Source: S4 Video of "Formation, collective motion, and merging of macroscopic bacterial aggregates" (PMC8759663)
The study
The authors mix Enterobacter cloacae (strain Ecc1, a pond isolate) evenly into soft minimal agar with glucose, where the cells gather into visible spots called aggregates. They study these on large plates, under the microscope and in simulations, asking how single-cell behaviour relates to the behaviour of whole aggregates.

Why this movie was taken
It is a close-up of part of the boundary of one aggregate. Cells were set in soft agar in a coverslip-bottom Lab-Tek chamber, kept at room temperature for about 24 h until aggregates were visible, then imaged with a 100X oil objective. The culture protocol mixes in about 5% RFP-expressing cells, but this movie shows only the phase contrast channel (grey), so no fluorescence is seen. Single panel. The yellow line is drawn by the authors and marks the approximate aggregate edge; it is not a structure. Frames are 1 min apart; the printed clock is hours:minutes, 00:00 to 02:17. Scale bar 40 µm.

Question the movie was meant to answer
What happens at the edge of an aggregate over time, and what do the individual cells there do?

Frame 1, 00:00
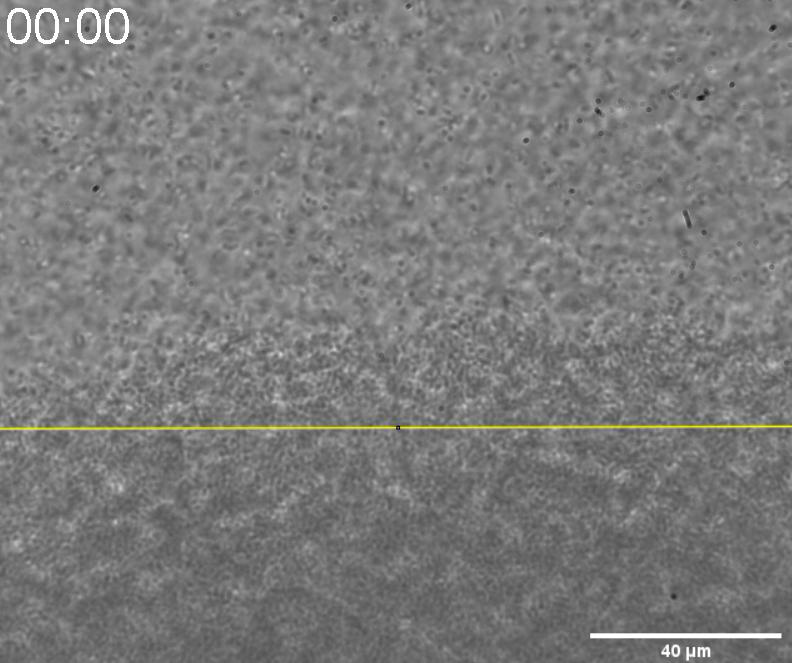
The aggregate is a crowd of *Enterobacter cloacae*, rod-shaped bacteria that carry flagella around the cell body and swim through the fluid-filled pores of soft agar. In the related *E. coli*, cells run, tumble and bias their runs toward attractants; some strains secrete their own attractant, so a chance cluster recruits more cells. Something similar probably gathers these cells, while glucose supports growth and the crowd depletes nutrients and oxygen locally. An aggregate can therefore be a standing balance between cells arriving, leaving and dividing, or a packed mass of cells that have stopped moving. The edge is where these differ: it could hold, advance, retreat or dissolve, with its cells either trapped or freely exchanging.

After about 24 h the aggregate is already established. Cells pack so closely below the authors' line that they merge into a continuous fine grain, whereas the agar outside holds scattered cells, including one clear rod about 4 µm long. The boundary is a gradient rather than a wall: crowded cells continue roughly 20 µm beyond the line in places, and the margin is uneven. No capsule or matrix is visible, though phase contrast could miss a thin one. One still frame cannot show which cells are swimming.

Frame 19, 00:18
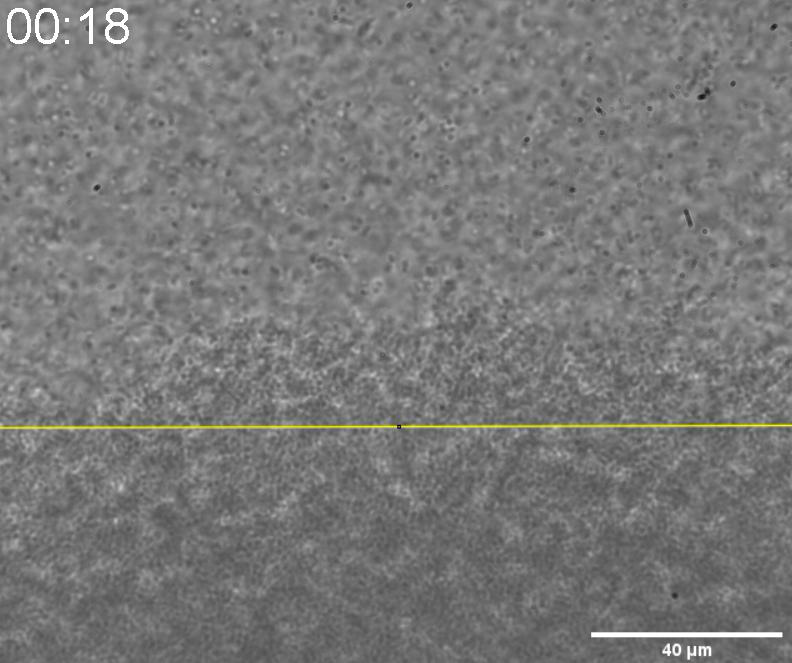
The aggregate is two populations side by side: packed cells that have stopped moving, and mobile cells outside. Inside the authors' line the cell-scale grain at 00:18 is almost the same as at 00:00, so cells there have kept their places and their neighbours for 18 minutes. The agar outside shows no such fixed grain, so agar structure cannot explain it, and local swapping of cells would have erased it. Little growth or division can have pushed these cells around either.

Outside, the small cells are rearranged every minute, while the rod and several dark cells or particles stay put and in focus. Most of these neighbours are probably swimming, and the fixed ones are probably stuck to the coverslip or trapped in agar. The rod shows no division.

The fringe beyond the line is the transition. Near the line much of the grain lasts from minute to minute; about 20 µm out little of it does. Packed cells give up roughly 2 µm of ground on average, perhaps a few more at one end, so the edge is nearly steady. That fits a packed mass with a loosening rim better than a crowd exchanging freely throughout.

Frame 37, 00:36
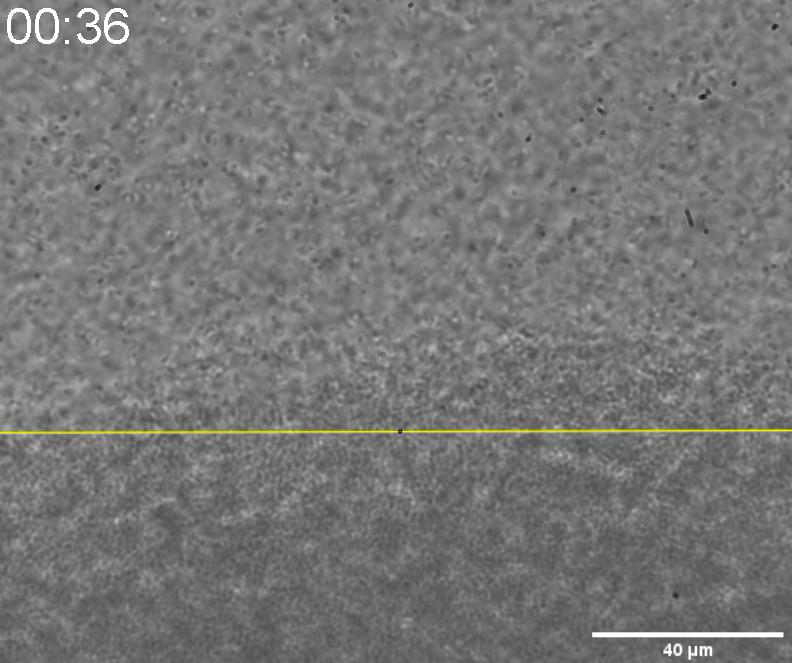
The aggregate is letting go of its fringe, fastest on one flank. Cells there that had kept their places give way to the reshuffling, sparser arrangement of the surrounding agar over a depth of about 12 µm, mostly between about 00:23 and 00:31. The middle of the edge follows with roughly 7 µm, while the opposite flank loses only 2–4 µm. The loosening therefore starts on one side and reaches less far along the edge.

The authors' line shifts by only about 1 µm in this time, so the cells move out well before the line records it. Packed cells just inside the line still hold their places relative to cells stuck in the agar, so the mass has not been pulled inward; its outermost cells have come loose.

Growth alone would push the margin outward. Probably immobile cells here regain the ability to swim and leave, although they could also be released passively once neighbours holding them go. Changing nutrients, oxygen or attractant might trigger either, but none is measured. At one frame per minute the departing cells cannot be followed.

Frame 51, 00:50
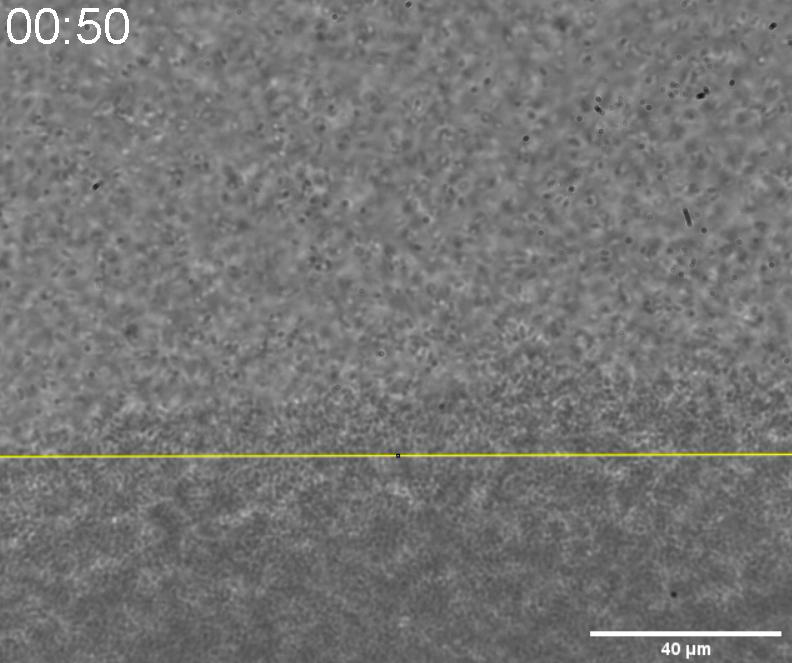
The aggregate now releases cells from the part of its edge that had held. The flank that loosened first pauses, while toward the opposite flank the packed cells give up about 5 µm and the middle about 3 µm. The release has thus spread along the margin, which suggests that whatever loosens the cells reaches different stretches at different times. One clump lags behind its neighbours, still holding its grain while cells beside it have thinned to the density of the surrounding agar.

The authors' line moves inward by about 5 µm in 14 minutes, but averaged along the edge the packed cells retreat about 2–3 µm, roughly 0.2 µm per minute. The line is partly catching up with earlier loss. Flagellated bacteria typically swim micrometres per second, so a front this slow is unlikely to be cells swimming inward together; it probably records how fast immobile cells are set free.

The interior cells keep their places relative to stuck ones. The aggregate is therefore not sliding inward, although it could still relocate by losing cells here and gaining them elsewhere. No exodus is resolvable outside. The stuck rod still shows no division.

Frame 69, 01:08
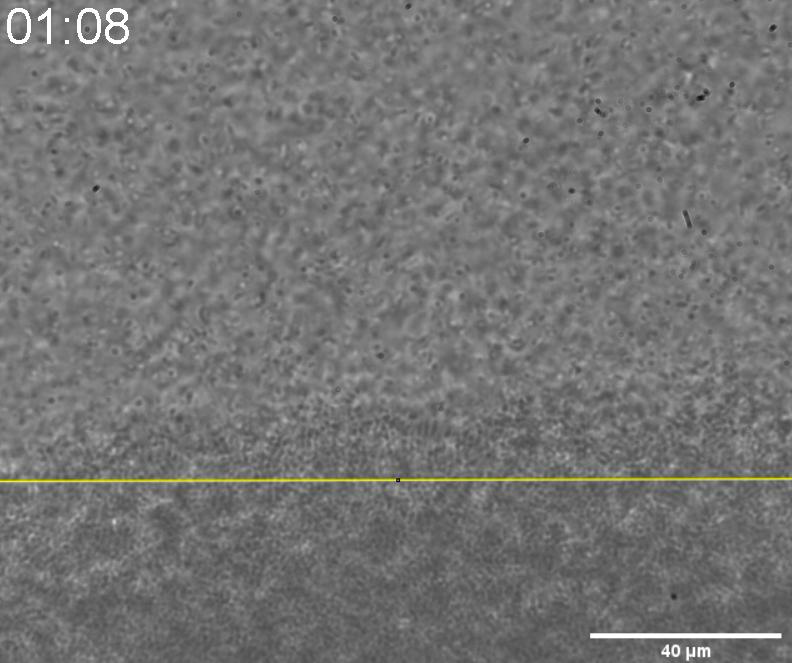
The aggregate keeps losing its margin, slowly and unevenly. The loose clump that lagged behind has thinned, and packed cells toward that side give up about 5 µm; the far end of the first flank also retreats by several micrometres, while the stretch between them moves only 1–2 µm. On the opposite flank a pocket about 10 µm wide, in which cells no longer keep their places, opens into the packed edge. Release is therefore local, happening patch by patch, and does not peel the edge off evenly.

The packed cells inside hold their positions and neighbours to within a micrometre while the edge approaches them. Because the cell-scale grain itself persists, not just the coarse patches, these are immobile cells, and the aggregate is not sliding inward as a body. Cells appear to stay locked in place until the loosening edge is nearly on them.

The authors' line moves about 5 µm, mostly in one step around 00:56–00:59 with no matching jump by the cells, so its steps do not time the release. The stuck rod remains undivided.

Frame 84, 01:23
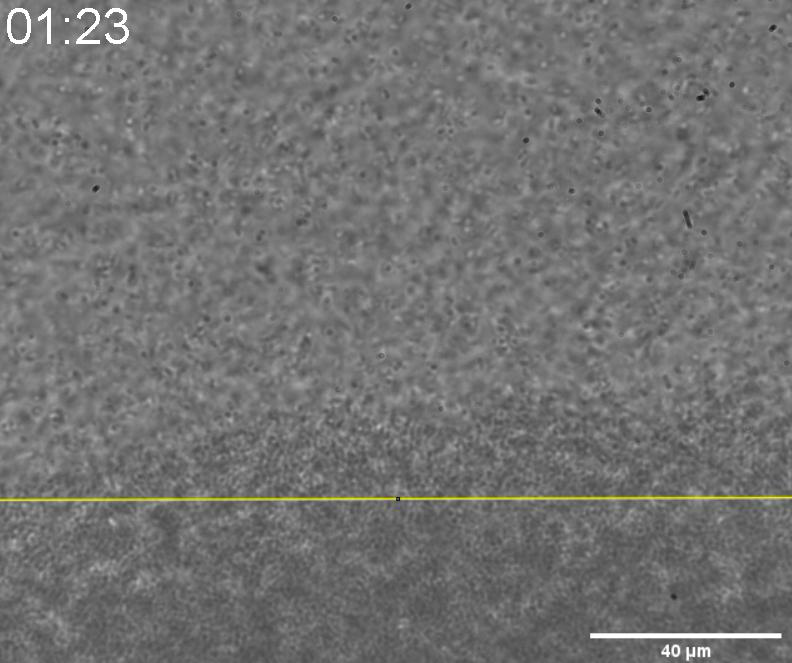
The aggregate is still being unpacked at its edge, but slowly: about 2 µm on average in 15 minutes. The two flanks lose about 2–3 µm and the middle about 1 µm, so loss is no longer concentrated on the flank that thinned first. The pocket of mobile cells on the opposite flank remains open, a sign that neighbouring stretches of the same edge can differ for many minutes. Crowding in the fringe rises and falls from frame to frame, which fits mobile cells passing through it, but no lost ground is clearly refilled with cells that stay put.

Patchy attractant, oxygen or nutrient supply could explain the unevenness, as could chance.

The authors' line moves in by about 4 µm, more than the cells, so the middle of the fringe now extends roughly 18 µm past it. Packed cells inside still keep their places, which continues to favour release at the edge over the mass sliding inward. Some stuck cells change contrast slightly, so a small focus shift may exaggerate density differences. The stuck rod shows no clear division, and no outward stream of cells is visible.

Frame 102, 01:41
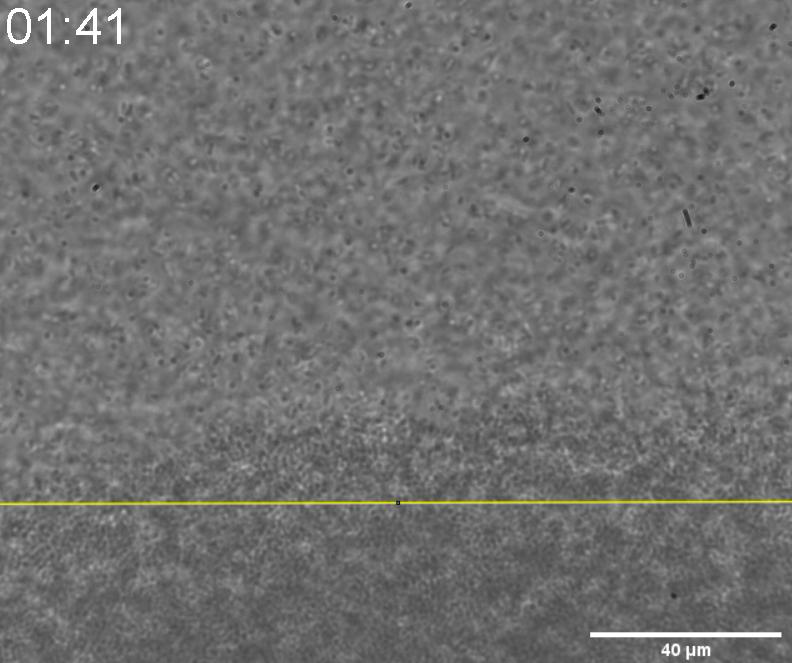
The aggregate's edge has nearly paused in the middle, where packed cells give up about 1 µm in 18 minutes, but it still retreats on both flanks by about 3 µm. The central crowd ends roughly 18 µm beyond the authors' line, which moves inward only about 1 µm. Density along the fringe rises and falls between frames without adding up to a large loss.

The contrast between the two populations stays sharp. In the agar outside, small cells form a new arrangement every minute around a stuck dark cell that does not move, whereas inside the line the cells mostly keep the neighbours they had at 01:23. The surroundings are therefore full of mobile, probably swimming cells, and the interior is not; whatever exchange occurs is confined to the fringe. No crossing can be followed.

A slow middle beside retreating flanks argues against one uniform trigger acting on the whole edge at once. The match inside is a little poorer than before, equally along the edge, so a small focus change is likelier than cells rearranging. The stuck rod remains undivided, but one immobilised cell may not represent growth in the crowd.

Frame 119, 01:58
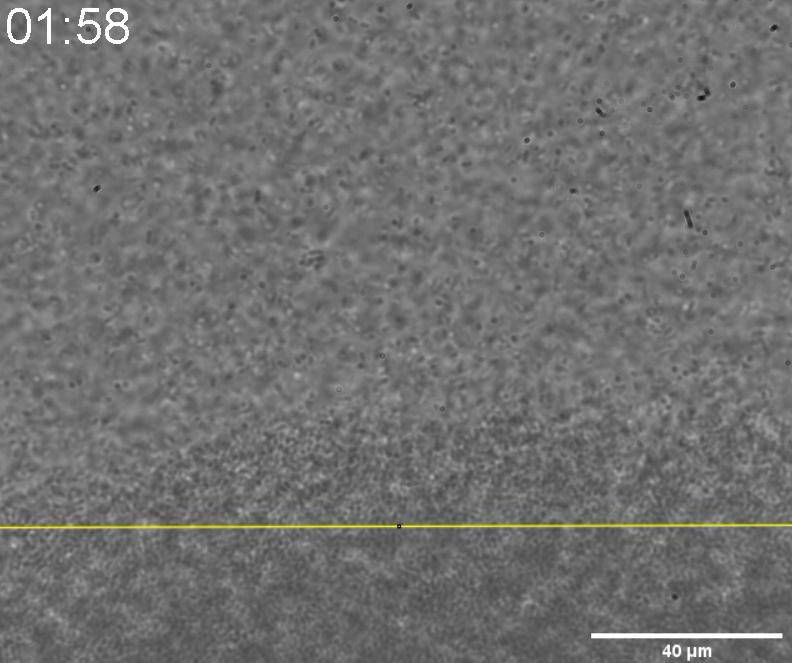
The aggregate's edge gives way again where it had paused. Packed cells retreat about 2–3 µm in the middle and about 3 µm on the neighbouring part of the flank that thinned first, while the opposite flank and the far end hardly move. The stretches that lose ground have thus changed places since the previous interval, so release seems to come in local bouts.

The authors' line moves inward about 5 µm, half of it between 01:50 and 01:52, with no matching sudden retreat of cells; the crowd now extends about 21 µm past it. If the line follows overall darkness, it may report thinning of the crowd above and below the focal plane: the contrast in darkness between the interior and the agar outside is smaller than at the start. The cells in focus behind the line nevertheless keep their places, so this is not a loosening of the packed layer itself.

Outside, a few rods appear side by side at 01:58 that were absent at 01:55, probably mobile cells passing through this plane. The stuck rod looks darker, but nearby cells change contrast too, so a focus shift is likelier than division.

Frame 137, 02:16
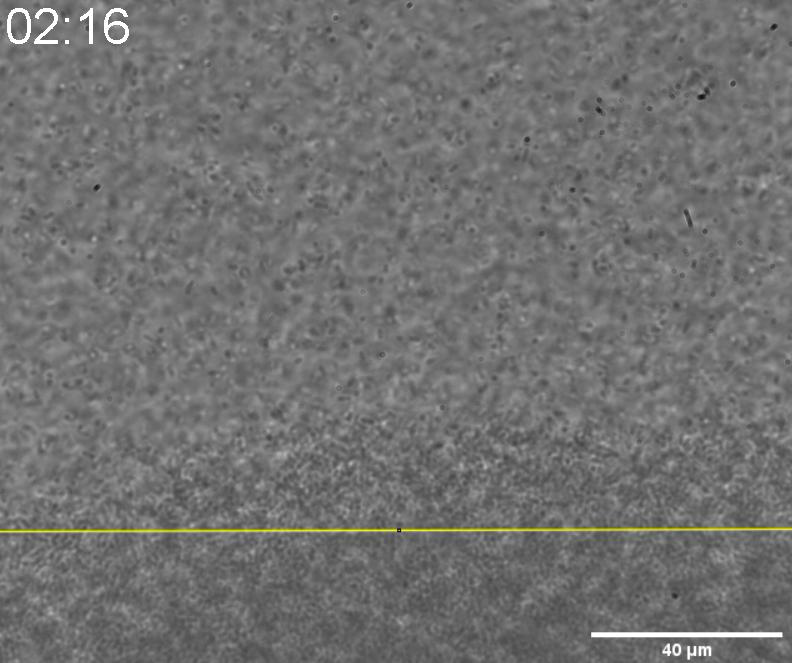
The aggregate's margin goes on retreating slowly, about 2 µm on average over these 18 minutes, and is not in balance. The flank that thinned first loses most, about 4 µm, chiefly by 02:07; elsewhere packed cells give up about 1–2 µm. The central crowd ends about 22 µm beyond the authors' line, which moves inward only about 1 µm, so here the line lags behind the cells on that flank.

Crowding in the fringe flickers from frame to frame because mobile cells keep passing through it, and the small cells outside keep changing arrangement around the stuck ones. The packed cells behind the line do neither: most keep their places through the interval, least well near the retreating flank, as expected if cells loosen when the edge reaches them.

The stuck rod looks straight and undivided.

Over two hours the aggregate has lost a rim of once-immobile cells without its remaining cells moving inward. The margin is loosely held only in a transition zone some tens of micrometres wide at most, and it recedes in local bouts. Movement of the whole aggregate by gaining cells on another side remains possible, because its other edges are out of view.

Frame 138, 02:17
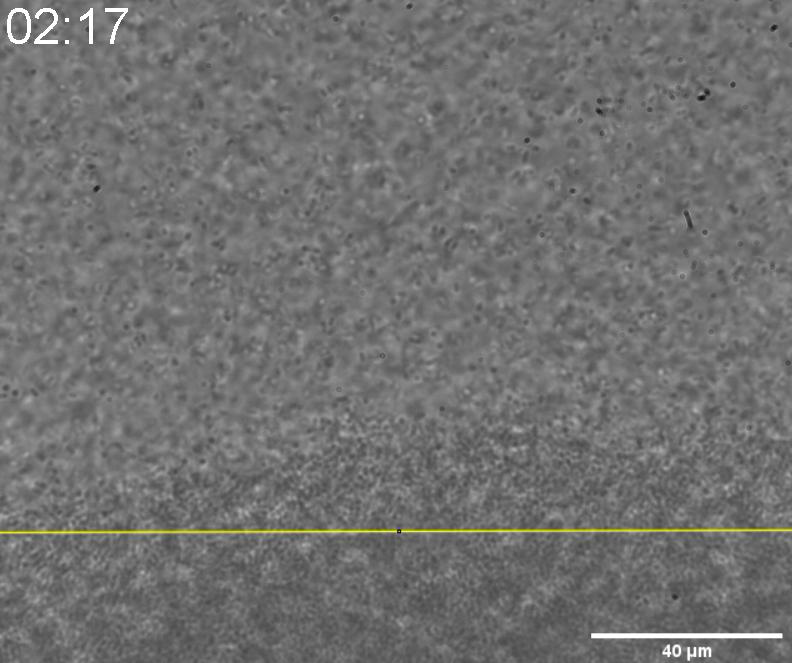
The aggregate keeps its margin unchanged in this last minute, and the minute shows both populations at once. In the agar outside, almost none of the small cells or clusters present at 02:16 can be matched at 02:17, although the stuck dark cells have not moved. Inside the authors' line the cells sit where they were. The fringe between, still about 22 µm deep in the middle, holds cells of both kinds, with fewer fixed ones toward its outer side.

One minute is enough to renew the outside neighbours in this plane. Swimming is the likely cause, since flagellated bacteria can cross tens of micrometres in that time, though Brownian motion in fluid-filled pores could contribute. Cell traffic this fast stops at the packed cells, so it cannot be renewing the whole aggregate; only its rim is open to exchange, and no crossing is resolved.

The edge changes over tens of minutes while its neighbours change within one. Its pace is therefore probably set by how often immobile cells come loose, and not by how fast loose cells swim. The stuck rod shows no division.

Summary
Enterobacter cloacae* complex strains swim by runs and tumbles, yet many of their cells may not swim at a given time [PMC6448878]. This aggregate shows a similar division in space. Inside the authors' line, cells are packed and immobile: the cell-scale grain is nearly unchanged after 20 minutes, and deep inside it is still recognisable after 80. Outside, cells are rearranged within a minute around a few stuck ones. The fringe, about 20 µm wide, is the transition. From 00:00 to 00:18 the edge is nearly steady. By 00:36 one flank has come loose over about 12 µm, most of it between 00:23 and 00:31. The release then reaches the opposite flank, mainly between 00:36 and 01:08, and continues slowly in local bouts to the end.

End to end, the packed cells and the authors' line both retreat about 22 µm, roughly 0.16 µm per minute on average, but the line hardly moves before 00:36, when the cells have already lost about 8 µm. Interior cells shift less than about 1 µm against stuck ones, so the aggregate does not slide inward: its outermost cells stop holding their places and the crowd there thins. Regained swimming is the likely cause, but neither its trigger nor any chemical signal is measured.

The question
The aggregate edge recedes about 22 µm over 137 minutes, unevenly along its length and fastest between about 00:20 and 00:36 (compare 00:00, 00:36, 01:08 and 02:17). The individual cells there change from fixed to mobile: ground that held cells keeping their places comes to hold only cells that are replaced within a minute. Where freed cells go, whether some re-enter, and whether this aggregate is shrinking or relocating cannot be decided at one frame per minute with one edge in view. Relocation is plausible: in the authors' companion movie of an advancing edge, the line moves outward about 63 µm in 79 minutes, and labelled cells behind that front also keep their places while those ahead are mobile. An aggregate could thus travel by gaining immobile cells on one side and freeing them on another.

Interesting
1. The fringe keeps a similar width, about 20 µm, while it moves into ground that was immobile interior at 00:00, and interior cells loosen only when the edge is nearly on them. This suggests that a short-range condition near the edge sets cells free, perhaps oxygen, nutrient or loss of neighbours. Fairly sure of the pattern, unsure of the cause. Test: track sparse RFP cells at several frames per second across the edge while changing oxygen or glucose.

2. Release is not simultaneous: one flank goes first, the other 15–40 minutes later, and a pocket about 10 µm wide opens into the edge around 01:06. Cells may free their neighbours, or local supply may vary. Moderately sure. Test: map the freeing time along the whole rim of one aggregate.

3. The interior grows less dark relative to the surrounding agar, while its cells in focus stay in place. The crowd above or below this plane may be thinning too, or the surroundings may be changing; illumination drift complicates this. Low confidence. Test: confocal stacks of fluorescent cells, with photobleaching to confirm that the packed cells do not exchange.

